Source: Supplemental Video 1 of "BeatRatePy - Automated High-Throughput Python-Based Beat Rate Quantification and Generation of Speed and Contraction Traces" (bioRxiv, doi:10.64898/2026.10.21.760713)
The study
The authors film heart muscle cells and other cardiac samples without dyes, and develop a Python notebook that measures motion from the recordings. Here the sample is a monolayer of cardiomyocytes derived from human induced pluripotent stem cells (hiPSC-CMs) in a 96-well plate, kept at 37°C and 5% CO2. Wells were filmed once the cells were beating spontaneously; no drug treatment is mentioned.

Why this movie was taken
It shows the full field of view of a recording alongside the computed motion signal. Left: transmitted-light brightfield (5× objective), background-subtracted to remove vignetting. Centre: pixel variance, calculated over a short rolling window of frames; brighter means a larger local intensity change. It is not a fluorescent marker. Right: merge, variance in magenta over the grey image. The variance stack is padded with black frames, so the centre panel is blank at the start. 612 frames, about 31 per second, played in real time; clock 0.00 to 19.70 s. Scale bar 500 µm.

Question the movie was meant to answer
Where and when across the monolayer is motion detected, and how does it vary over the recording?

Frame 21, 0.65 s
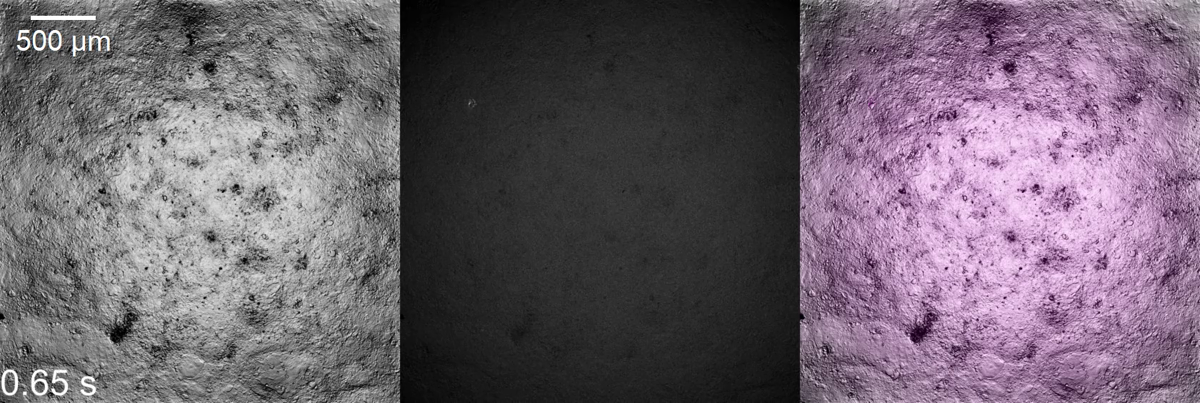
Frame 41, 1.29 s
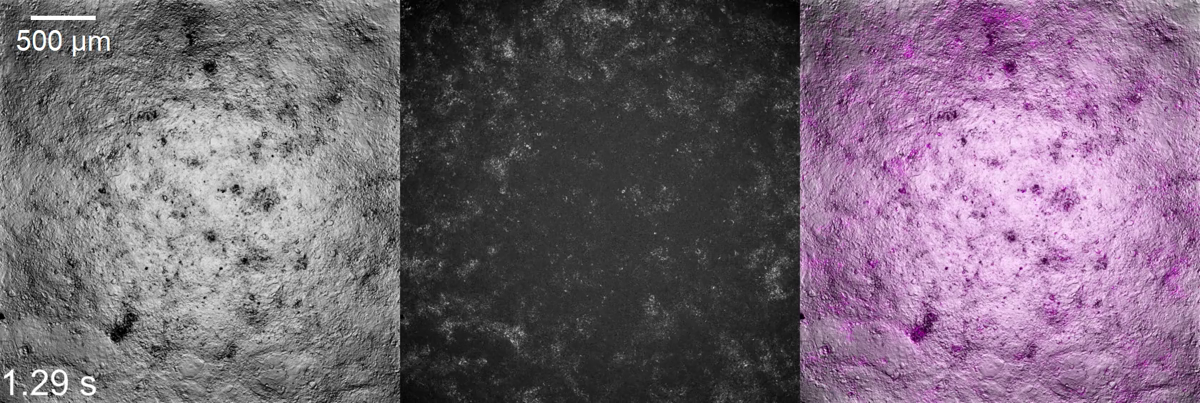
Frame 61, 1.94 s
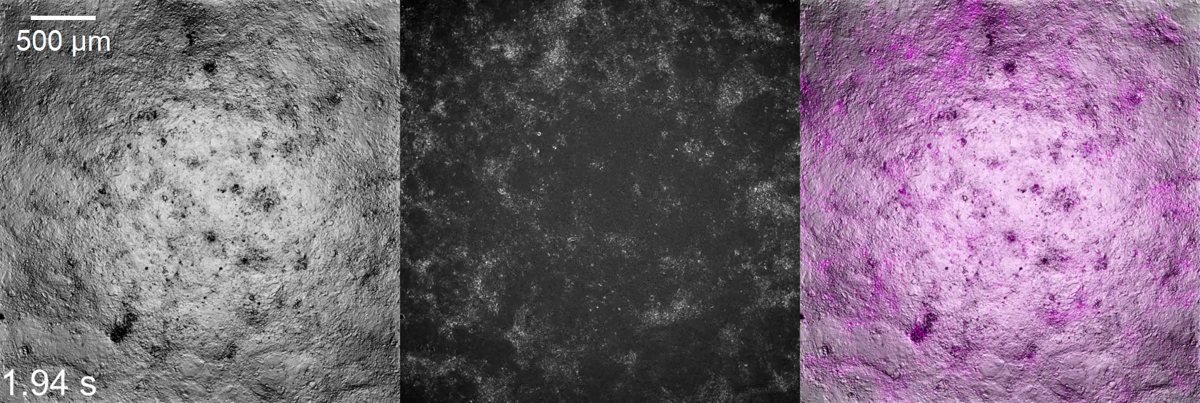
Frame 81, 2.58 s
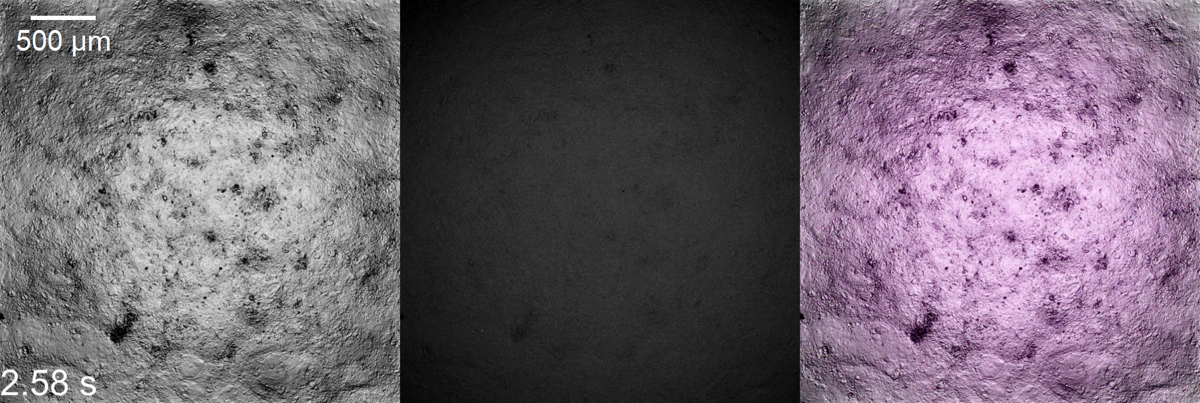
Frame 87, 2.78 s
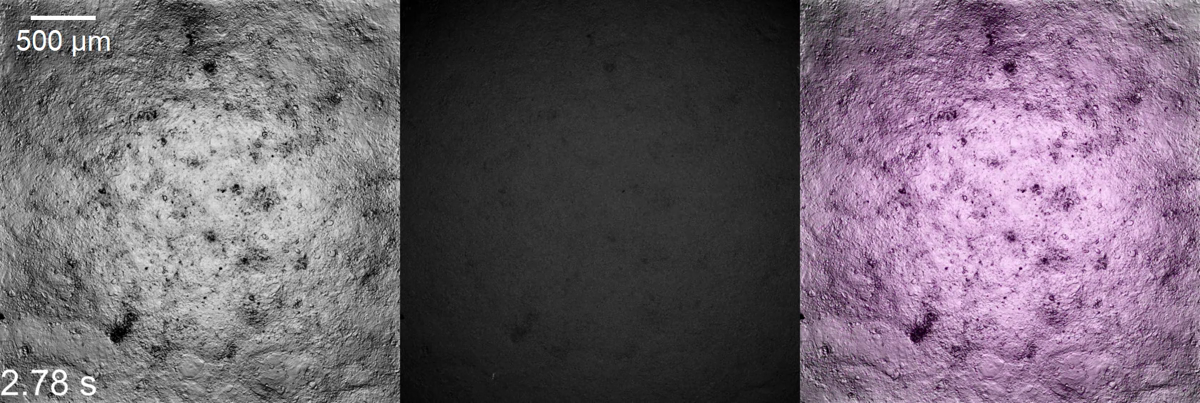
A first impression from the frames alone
A tiny site moves out and back late in every recorded rest without recruiting its neighbours. Seen: a ring-like variance spot pulses at about 0.6, 3.2, 5.8, 8.5, 11.1 and 18.7 s. These times are about 2.1-2.2 s after a beat begins and 0.3-0.5 s before the next. The first episodes show a second, weaker pulse roughly 0.2-0.3 s later. The spot stays in place in brightfield and nothing around it responds. Known: weakly coupled cardiomyocytes can fire on their own, and an overloaded sarcoplasmic reticulum can release calcium late in diastole. Inference: this may be a poorly coupled cell group, reset by each sheet beat, that contracts when the sheet cannot be recruited. The sheet around it (the sink) would be too large for it to drive. A tethered rounded structure swinging passively is the main alternative, but a passive swing about 1 s after the tissue has stopped needs its own explanation.

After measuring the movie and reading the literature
Tiny patches move alone between sheet-wide heart-cell beats
In one recording of a beating sheet of human stem-cell-derived heart cells, a patch about 0.1 mm across moved on its own in 8 of 8 pauses, about 2.1 seconds after the previous beat, while the tissue around it stayed still; a few other patches did so in some pauses, and the cause is untested.

What could not be tested comes first: no calcium, voltage, drug or pacing data exist, so the cause is unknown, and the one timing test of reset by the beat is inconclusive.

The sheet contracts about every 2.59 s and is otherwise still. One patch at upper left moves by itself in 8 of 8 rests, not the six first listed; the strictest criterion counts 7 of 8. Movement begins 2.07 ± 0.034 s after the previous beat and about half a second before the next. It reaches 45-50 µm and the ring outside shows no rise. Brightfield agrees: the patch is stationary until 1.94 s after the beat, shifts abruptly, and returns only about halfway by 2.45 s. "Out and back" is partly right. The second pulse occurs in 5 of 8 rests and is largest late, not early.

It is not the only such place. A search for repeats found seven sites and none in the sign-flipped control. Brightfield free of the clock supports three others at every detected event (6 of 6, 4 of 4, 3 of 3), seen in 6, 4 and 3 of 8 rests. Two of four events at a further site are supported; the last two sites are weak. Quiet-time controls were occasionally as high.

Does the last beat set the timing? The delay looks constant, but the cycle varies by only 0.11 s. The slope of delay on cycle is -0.15 with a 95% interval of -1.18 to 0.88, and delay and lead scatter do not differ (p=0.14). A site with its own matched period remains possible.

Active contraction of a small cell group seems most likely (about 75%), because a passive part should move while its surroundings move rather than 0.9 s after they stop. A tethered body that snaps late is not excluded, and the incomplete return fits a twitch less well. Calcium release, pacemaker activity, weak coupling and a large electrical sink are inference.

The zoom of the same recording shows no event, but where it lies is uncertain; the spheroid shows none convincingly. There is no second monolayer.

Figure 1, Supplement Figure 1 and the passages read show only sheet-wide beating. The nearest opened work, PMC6062622, images late calcium waves in single cells of drug-treated rat muscle. Left as new is the undrugged, dye-free, human-sheet example at one site, plus three less regular ones. It is a new case of a known kind, of moderate interest.

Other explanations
1. Passive swing, snap or recoil of a tethered body: for, visible bump, fixed phase, incomplete return; against, stillness until about 2.0 s then abrupt onset, and differing latencies elsewhere. About 15%; no arrest test.
2. Rendering, compression or clock-text artefact: at A against, since brightfield and clock-free green agree and sign-flipped sites are 0. Under 2% at A; higher at weak sites (x163,y198) and (x83,y82).
3. Site triggers the next beat: nothing spreads from it; but activation spread (about 0.03 s) is under one sampling interval, so beat origin cannot be mapped. About 3%.
4. Free-running site whose period matches the sheet: own period 2.50-2.64 s against 2.54-2.65 s; not excluded over 7 cycles. This is a timing alternative within active contraction.
5. Late relaxation: displacement starts from a stationary position, so about 5%.

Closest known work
Nearest opened: PMC6062622 (passages). Rat trabeculae with isoproterenol and caffeine show diastolic calcium waves in individual myocytes and spontaneous contractions after a refractory latency (first at 310 ms), and discuss damping by neighbours. Same: late, local, beat-timed activity. Differs: calcium imaged, drug-provoked, adult rat. Left as new: undrugged hiPSC sheet, label-free, one fixed site repeating in 8 of 8 rests; not its cause.
PMC3656860 (opened, passages): theory of a refractory time after a beat then a random wait; no hiPSC experiment.
PMC9299844 (opened, passages): hiPSC-CM sheets on rigid surfaces contract unevenly over about 100 µm, but during the beat.
PMC4452796 (opened, passages): several activation sites in neonatal rat sheets that propagate.
PMC13351706, PMC3433449: abstracts only; source-sink suppression, afterdepolarizations in CPVT cells.

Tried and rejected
Reset by the previous beat: slope CI -1.18 to 0.88 and variance ratio p=0.14, too weak to claim; permutation p=0.63; correlation of lead with cycle arises arithmetically. Rayleigh R=0.99 does not exclude a matched period.
Brightfield test on the left panel for (x94,y375) and (x8,y381) dropped because clock text overlaps; repeated on the merge green channel, where residual clock-area change was lower but not zero (15.7 against 4.8 grey levels). Quiet-time controls there were sometimes high (2 of 7 at A, (x94,y375) and (x8,y381)).
Rigid-shift tracking at A did not resolve the motion. The z>5 pixel count gave similar low-repeat numbers in the flipped control; a percentile baseline gave false flipped hits. The first search, with inflated noise, found 4 sites. The loose S3 mask included beat edges.

